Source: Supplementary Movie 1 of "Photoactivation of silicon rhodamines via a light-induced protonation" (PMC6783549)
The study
The authors describe a far-red silicon rhodamine dye that is dark until switched on by UV or violet light, make versions that bind HaloTag or actin, and test them in confocal, single-particle tracking and single-molecule localization microscopy (SMLM).

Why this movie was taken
It tests the HaloTag dye (PA-SiR-Halo) for SMLM inside living cells. U-2 OS cells were transiently transfected with TOMM20-Halo, a protein of the outer mitochondrial membrane, and stained with the dye. No drug or other treatment is described. The single grey channel shows reconstructed positions of dye molecules, blurred with a 12 nm Gaussian; brighter means more localizations. Raw images used 50 ms exposures with 642 nm excitation and were processed with HAWK and multi-emitter fitting. It is a rolling-frame movie; the related figure used 200 raw frames (10 s) per image, so neighbouring frames probably share data. The printed clock runs from 0 to 64 s, about 1 s per frame. A scale bar is drawn, but its length is not stated for the movie.

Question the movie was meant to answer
What do the labelled mitochondria look like at this resolution in a living cell, and does their shape or arrangement change over about one minute?

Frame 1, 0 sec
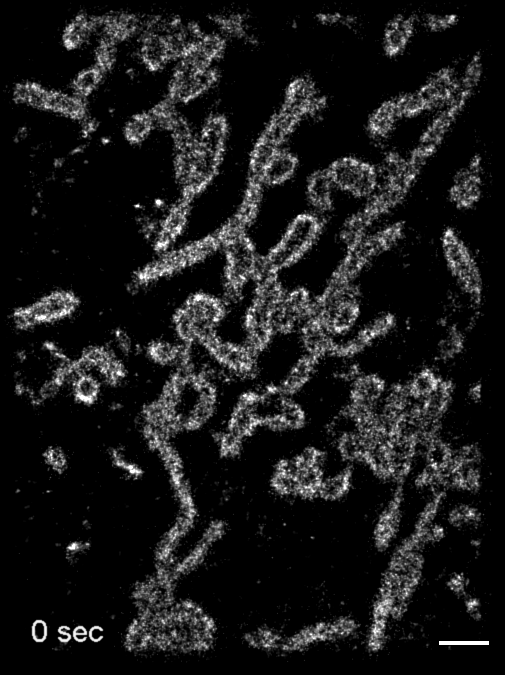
The labelled organelles are mitochondria in a living U-2 OS cell, outlined by TOMM20-Halo. TOMM20 is a receptor of the TOM complex, which recognises newly made proteins and passes them through the outer membrane. Because the tag sits on that membrane, it reports the organelle's outer surface and not the matrix or cristae. In mammalian cells generally, mitochondria form a network remodelled by fusion (mitofusins, OPA1) and fission (DRP1), while motors pull them along microtubules and the ER contacts them. With no treatment described, the experiment asks how much of this remodelling unfolds within a minute.

At the start, this cell holds a mixed population: long tubules, some apparently branched, run through the centre beside short rods and rounded bodies. Several show bright rims around a dimmer interior, as in the elongated, blunt-ended loop near the central junction, which fits label confined to an envelope around an unlabelled lumen. Small rings could be rounded mitochondria or curled tubules. Broader, evenly filled patches are probably flattened or overlapping mitochondria, so apparent junctions need not be fused membranes. The granular texture probably reflects sparse sampling of molecules rather than TOM clusters. Overexpressed TOMM20 might itself alter shape, and one frame cannot show whether fission or fusion is under way.

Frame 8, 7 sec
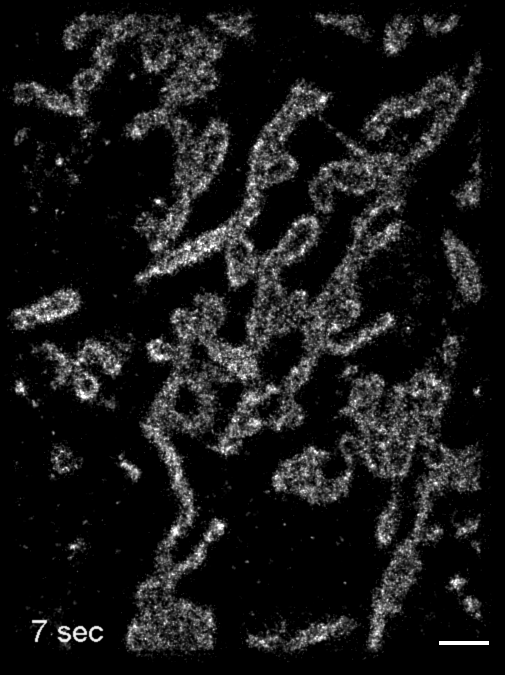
Within seconds the network remodels locally while its overall layout holds. The clearest event is a thin membrane tubule, much narrower than its parents, crossing from the diagonal mitochondrion, where the arched one abuts it, to the upper tip of the long central mitochondrion. It first shows at about 3-4 s only near the diagonal mitochondrion and reaches the opposite tip by 6-7 s, so the diagonal one probably extended it. It carries TOMM20, so it includes outer membrane; whether it holds inner membrane or matrix is not shown, and force can pull out matrix-free tubules in other cells (PMC10998583). Kinesin-1 (KIF5B) drives such tubules along microtubules in COS-7 cells (PMC7478960), and that is probable here. Contact does not prove fusion. Because each image pools about 10 s, its gradual brightening partly reflects accumulating localizations.

The arched mitochondrion closes up against the widened diagonal one. In the central cluster, a second, hook-shaped mitochondrion beside the broad ring changes from a rimmed, rounded head to a two-lobed one, consistent with a flexible envelope being pulled or bent. I see no convincing fission.

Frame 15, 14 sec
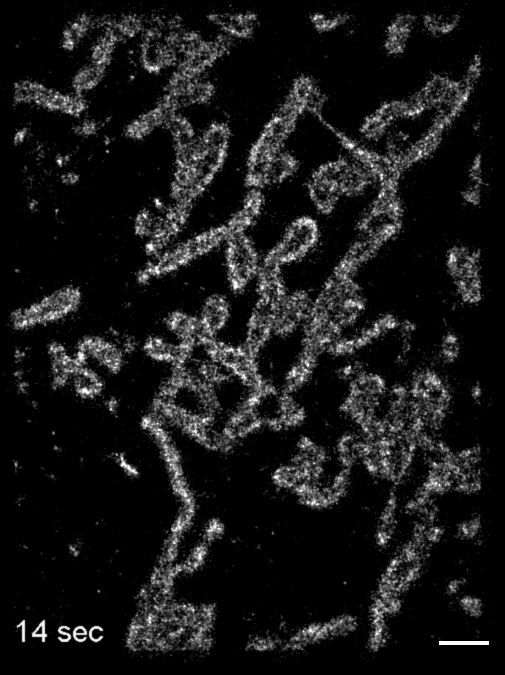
The mitochondria keep exchanging contacts, and the thin tubule is now a firmer bridge. It tapers from a broad base on the diagonal mitochondrion to a fine thread at the upper tip of the long central one, while the arched mitochondrion draws back into a more rounded body by 12-14 s. The taper suggests membrane drawn out of the diagonal mitochondrion, probably under motor tension. The diagonal one also bends: its short side arm meets its upper limb, enclosing a small loop at 8-12 s, and by 14 s the two look like one kinked tubule. Overlap could produce the same picture. The arched body's separation could be fission or simply the end of overlap; no constriction is resolved.

In the central cluster, a rod-like oblique arm reaches the lower small loop, and the broad ring's lower edge extends to meet the same mitochondrion, enclosing a larger loop. These are new contacts, not proven fusions. At the right edge a spindle-shaped mitochondrion shortens and widens, its length falling from nearly three times its width to about twice. It may be rounding up, or tilting out of the focal plane.

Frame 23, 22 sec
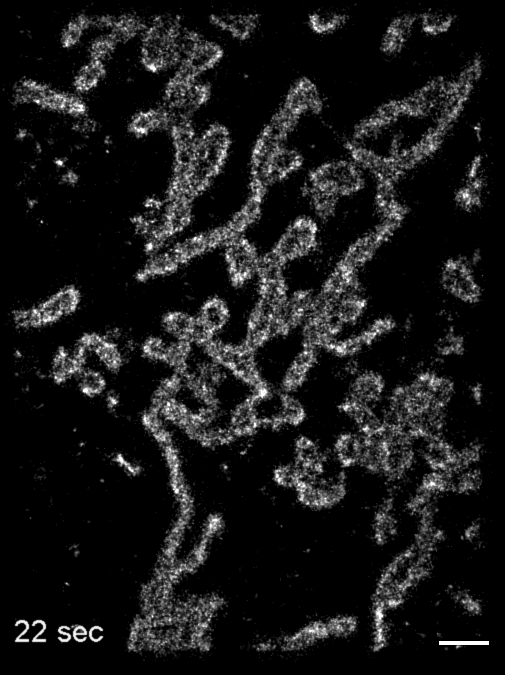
The fine bridge is being lost, so this membrane link was transient and did not widen into a stable tubule. Its thread fades from about 15-16 s and is only a dotted trace by 22 s. The half beside the central mitochondrion empties while the half beside the diagonal one is still labelled, as expected if the tubule let go of the central tip and recoiled toward its source. Pooling turns an abrupt loss into a fade of about this length, so the real break was probably several seconds earlier and the full bridge lasted only about 10 s. Its base persists on the diagonal mitochondrion and now meets the free end of the short upper rod, closing a spindle-shaped loop; continuity of the two membranes is not shown.

In the centre, the side lobe of the blunt-ended mitochondrion, which already touched the diagonal one, is pressed more broadly against it by 18-19 s. At the lower right, a short mitochondrion hanging from the neighbouring cluster by a thin stalk draws up into a pear shape while its stalk becomes sparse from about 18 s. This could be fission, or a tether too thin to sample well.

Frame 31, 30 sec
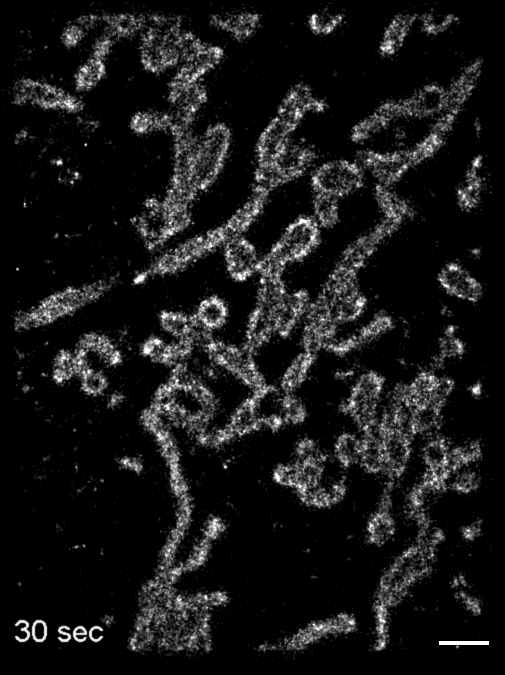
A short mitochondrion at the cell's left now reaches toward the long central one, so the network gains a new end-to-end approach. Its free end changes little until about 27 s, then a tapering tip appears ahead of it within 2-3 s, almost touching the other's narrowed, densely labelled end. Motor pulling along a microtubule is probable. The rod may be sliding rather than stretching, because its other end lies at the field edge and pooled positions smear a moving body. A faint gap remains, so fusion is not shown.

Other contacts prove reversible. The upper rod pulls away from the diagonal mitochondrion's base by about 26 s, reopening the spindle-shaped loop, and the blunt-ended mitochondrion's side lobe begins to part from its diagonal neighbour. Both therefore look more like touching or tethering than membrane fusion. Meanwhile, the long mitochondrion's side branch spreads to the formerly arched body, and the small loop hanging below the long mitochondrion meets the blunt-ended one's neck. Where the lost bridge had been attached, the long mitochondrion's upper end is drawn into a short spike, perhaps still tethered there.

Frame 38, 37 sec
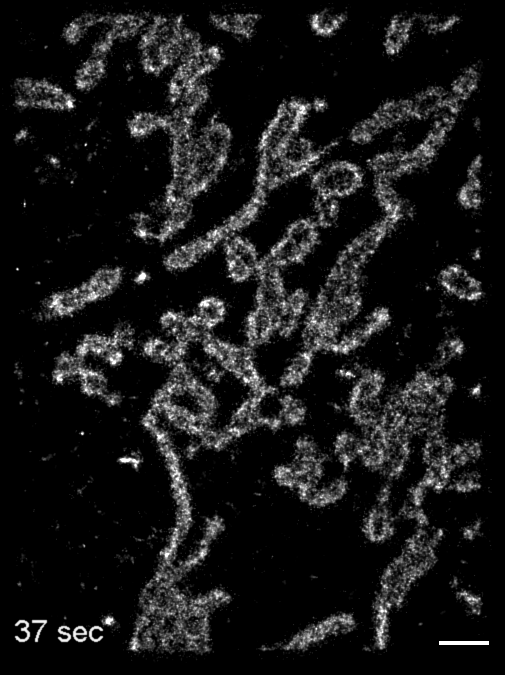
The long central mitochondrion pulls back from the end-to-end approach while sending out a new thin tubule near its other end, so the approach did not lead to fusion. Its lower tip goes from tapered to blunt by about 34 s, and the gap widens even though the left rod stays nearby. A compact, bright spot stays almost fixed where that tip had been. A similar spot is left at the upper end, where the short spike of membrane has nearly separated from the withdrawing tip by 36-37 s. Both may be small membrane pieces pinched off or left tethered as the tips retreat, or unrelated dye-rich particles. The left rod's trailing end has followed into the field, supporting sliding rather than stretching.

From about 33-34 s, the side branch extends a TOMM20-bearing thread past the formerly arched body, covering roughly two-thirds of the distance to the upper rod's free end by 37 s. Motor-driven tubulation is again probable, since only a narrow strand advances while the branch's broad base stays put. The stalked mitochondrion at the lower right has meanwhile rounded into a small ring.

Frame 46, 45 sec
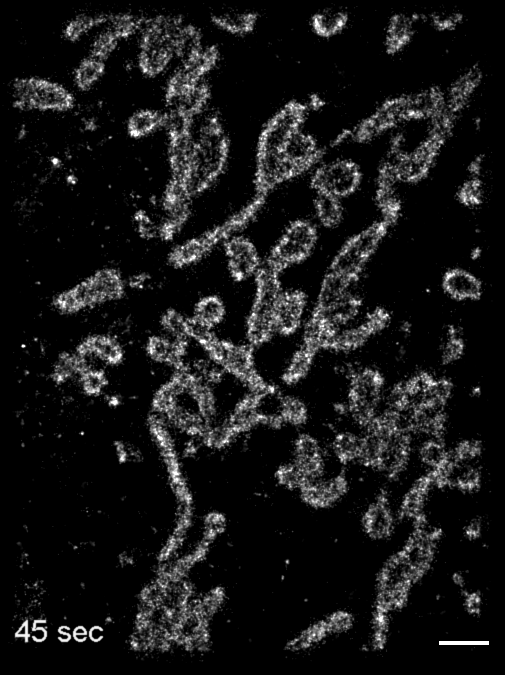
The side branch's thread now meets the upper rod, giving the network another fine TOMM20-bearing link. The rod's free end narrows into the thread's tip by about 41-42 s. From 43 s the thread is firmly joined to the rod, but a gap opens at its root on the branch, so at 45 s it hangs from its new partner. It may have broken at the base, or sampling there may be too thin; fusion is not shown. The branch's base draws in against its parent's upper arm, so that end becomes a teardrop-shaped loop.

A narrowed neck does not commit a mitochondrion to fission: the diagonal mitochondrion's lower rod, nearly cut off from its body at 37 s, is evenly joined by 42-45 s. The neck may have relaxed, or the rod may have turned or slid back into line. Beside it, the blunt-ended mitochondrion's side lobe rounds up, and its lower end broadens its contact with the oblique arm.

The compact spot near the left rod loosens into a faint patch from about 41 s, fitting a small, moving membrane piece; bleaching alone is unlikely because the field hardly dims. The left rod is back to about its earlier visible length, so its apparent elongation was mostly the smear of a sliding body.

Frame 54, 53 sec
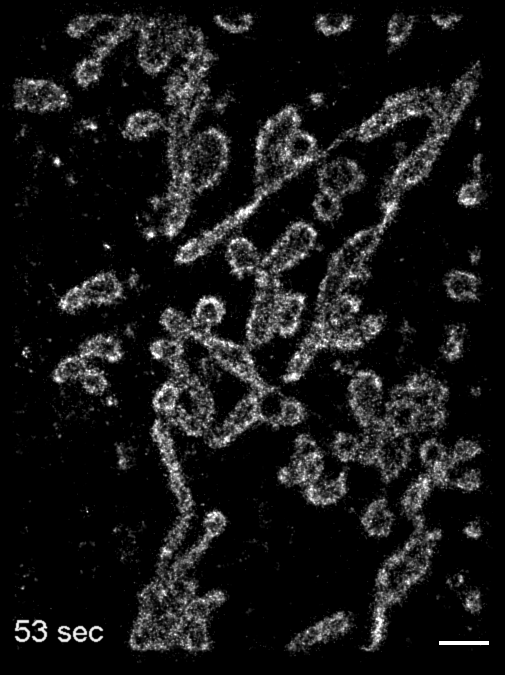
The new link between the long central mitochondrion and the upper rod now looks like a membrane strand under tension. The gap at its root closes by 47-48 s, and by 52-53 s the long mitochondrion's shaft has straightened into line with it, while the rod's end tapers into the strand. Motor pull on either partner is probable, and fusion remains unproven. The side branch beside the strand rounds into a small ring from about 49 s.

The diagonal mitochondrion also straightens: its upper part loses its bent, looped outline and narrows to a dense neck above the main body. Stretching could produce this without committing it to fission. Its side arm shortens into rounded lobes.

Rounding is now widespread. The spindle-shaped body beside the upper-left column becomes oval, the former spindle at the right edge is a nearly circular ring, and a small ring separates visually from the broad central one. Lost tension, swelling or tilting could contribute. Strong illumination makes mitochondria swell and turn into round, hollow bodies in other cells (PMC8161535), so light stress is possible but untested here.

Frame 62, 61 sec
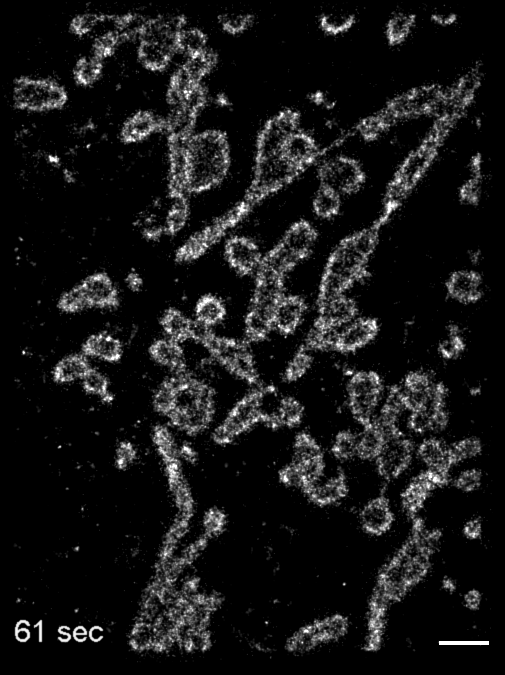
The mitochondria keep trading contacts while fragile-looking junctions recover, so the network is being rearranged more than broken down. The blunt-ended mitochondrion's narrow, beaded neck evens out from about 57 s into a broad sleeve joining head and body, as the diagonal one's lower neck did earlier. Its lower tip also withdraws from the oblique arm, which in turn pulls back from the lower junction and leaves a gap by 60-61 s. Such easy release favours touching or tethering over fusion.

The small ring beside the broad central one rejoins its outline by 57-58 s, so the earlier hint of fragmentation there is not supported; overlap or rolling of one body over another is likelier. The resulting rounded ring now stands clear of the long tubule below.

The diagonal mitochondrion's upper part becomes a slim, parallel-walled tubule, with its dense neck still intact, consistent with sustained tension. The strand to the upper rod persists but is sparser. At the lower right, the stalked mitochondrion is a round ring whose fine strand to the cluster is visible again, so its earlier fading did not prove fission. A sphere on a thin tether is the shape expected when a pulled tubule drains membrane from its parent body (PMC10998583).

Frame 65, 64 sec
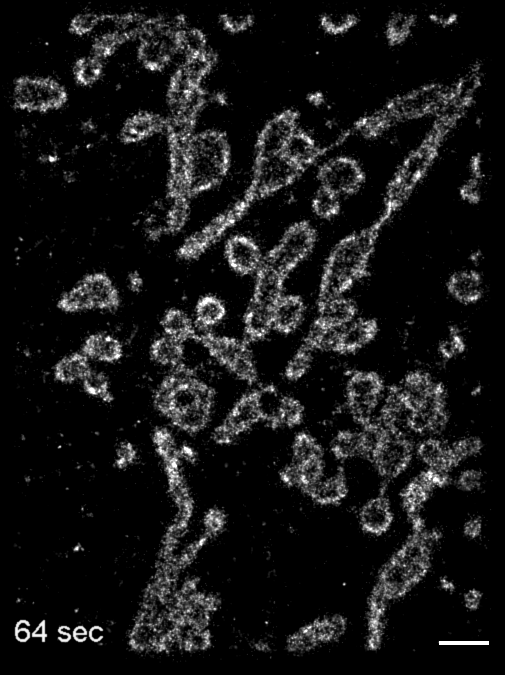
The mitochondria change little in these last seconds, as expected when successive images probably share most of their localizations. The main shift is in the diagonal mitochondrion, whose dense neck draws out into a slightly longer strand while the body below tapers toward it. Continued stretching is probable, though fission could start the same way, and the strand is unbroken when recording ends. A rim also becomes clearer between its main body and the rounded lobes, which may be a fold or separate overlapping organelles. The broad central ring now has a sharper small hole, supporting the reading of one rounded or curled mitochondrion.

The fine link to the upper rod and the stalk of the lower-right ring persist. Over the minute, then, the network keeps its layout while mitochondria bend, extend threads, and make and release contacts, and several short ones round up: the right-edge spindle, once nearly three times as long as wide, ends almost circular. TOMM20 alone proves neither fusion nor fission, because it does not report inner-membrane continuity or content exchange.

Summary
TOMM20-Halo marks the mitochondrial outer membrane, so bright rims trace each organelle's envelope. The cell starts with long tubules, rods and rounded bodies, and the overall layout persists for 64 s while local shapes and contacts change. From 3-7 s a thin TOMM20-bearing tubule grows from the diagonal mitochondrion to the long central one; it fades from 15-16 s to a trace by 22 s, so the full bridge probably lasted about 10 s. Around 30 s a left rod slides toward the central mitochondrion end to end, but the two part by 34-37 s, leaving a small bright spot between them. A second thread leaves the central mitochondrion's side branch from 33-34 s, meets the upper rod at 41-42 s, shows a brief gap at its root at 43-45 s, and persists to the end. By 53 s the diagonal mitochondrion has straightened above a narrow neck, which is thin but unbroken at 64 s. Other necks broaden again, and several contacts release. Throughout, short mitochondria become rounder. Motor pulling and membrane tension probably drive the threads.

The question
The movie answers this partly. It shows clearly that the labelled mitochondria appear as hollow, rimmed tubules, rods and rings, with connecting threads far thinner than the organelles (14, 53 and 64 s). It also shows that shape and local arrangement change within a minute: the first bridge is present at 14 s and gone by 37 s, the second link is forming at 37 s and established at 53 s, and rounded bodies are commoner at 64 s than at 0 s. It does not show whether contacts are fusions or separations are fissions. Pooling about 10 s per image blurs fast events and makes a sliding mitochondrion look stretched, and without a control the cause of the rounding is unknown.

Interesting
First, short mitochondria round up: the right-edge spindle's length falls from about 2.8 times its width at 0 s to nearly equal by 64 s, and the left rod, after sliding, shortens and broadens from about 50 s. This could be swelling, loss of tension, tilting or phototoxic stress, which rounds mitochondria in other cells (PMC8161535). I am confident of the trend, not the cause. Compare lower light doses and unilluminated cells, with a membrane-potential dye and normal TOMM20 levels.

Second, fine threads form: one lasts about 10 s, another more than 20 s, and a third tethers a lower-right mitochondrion that turns from a rod into a ring. They may be motor-pulled tubules, as KIF5B makes in other cells (PMC7478960), and pulling can drain a body toward a sphere (PMC10998583). The threads are clear; the mechanism is a guess. Image microtubules and a matrix marker together, and deplete KIF5B.

Third, narrow necks can recover, as in the diagonal mitochondrion's lower rod (37 to 45 s) and the blunt-ended one (57-61 s). Constriction may therefore be reversible, although rotation or overlap could mimic this; confidence is moderate. Image DRP1 and the ER, and photoactivate a matrix protein to test continuity.

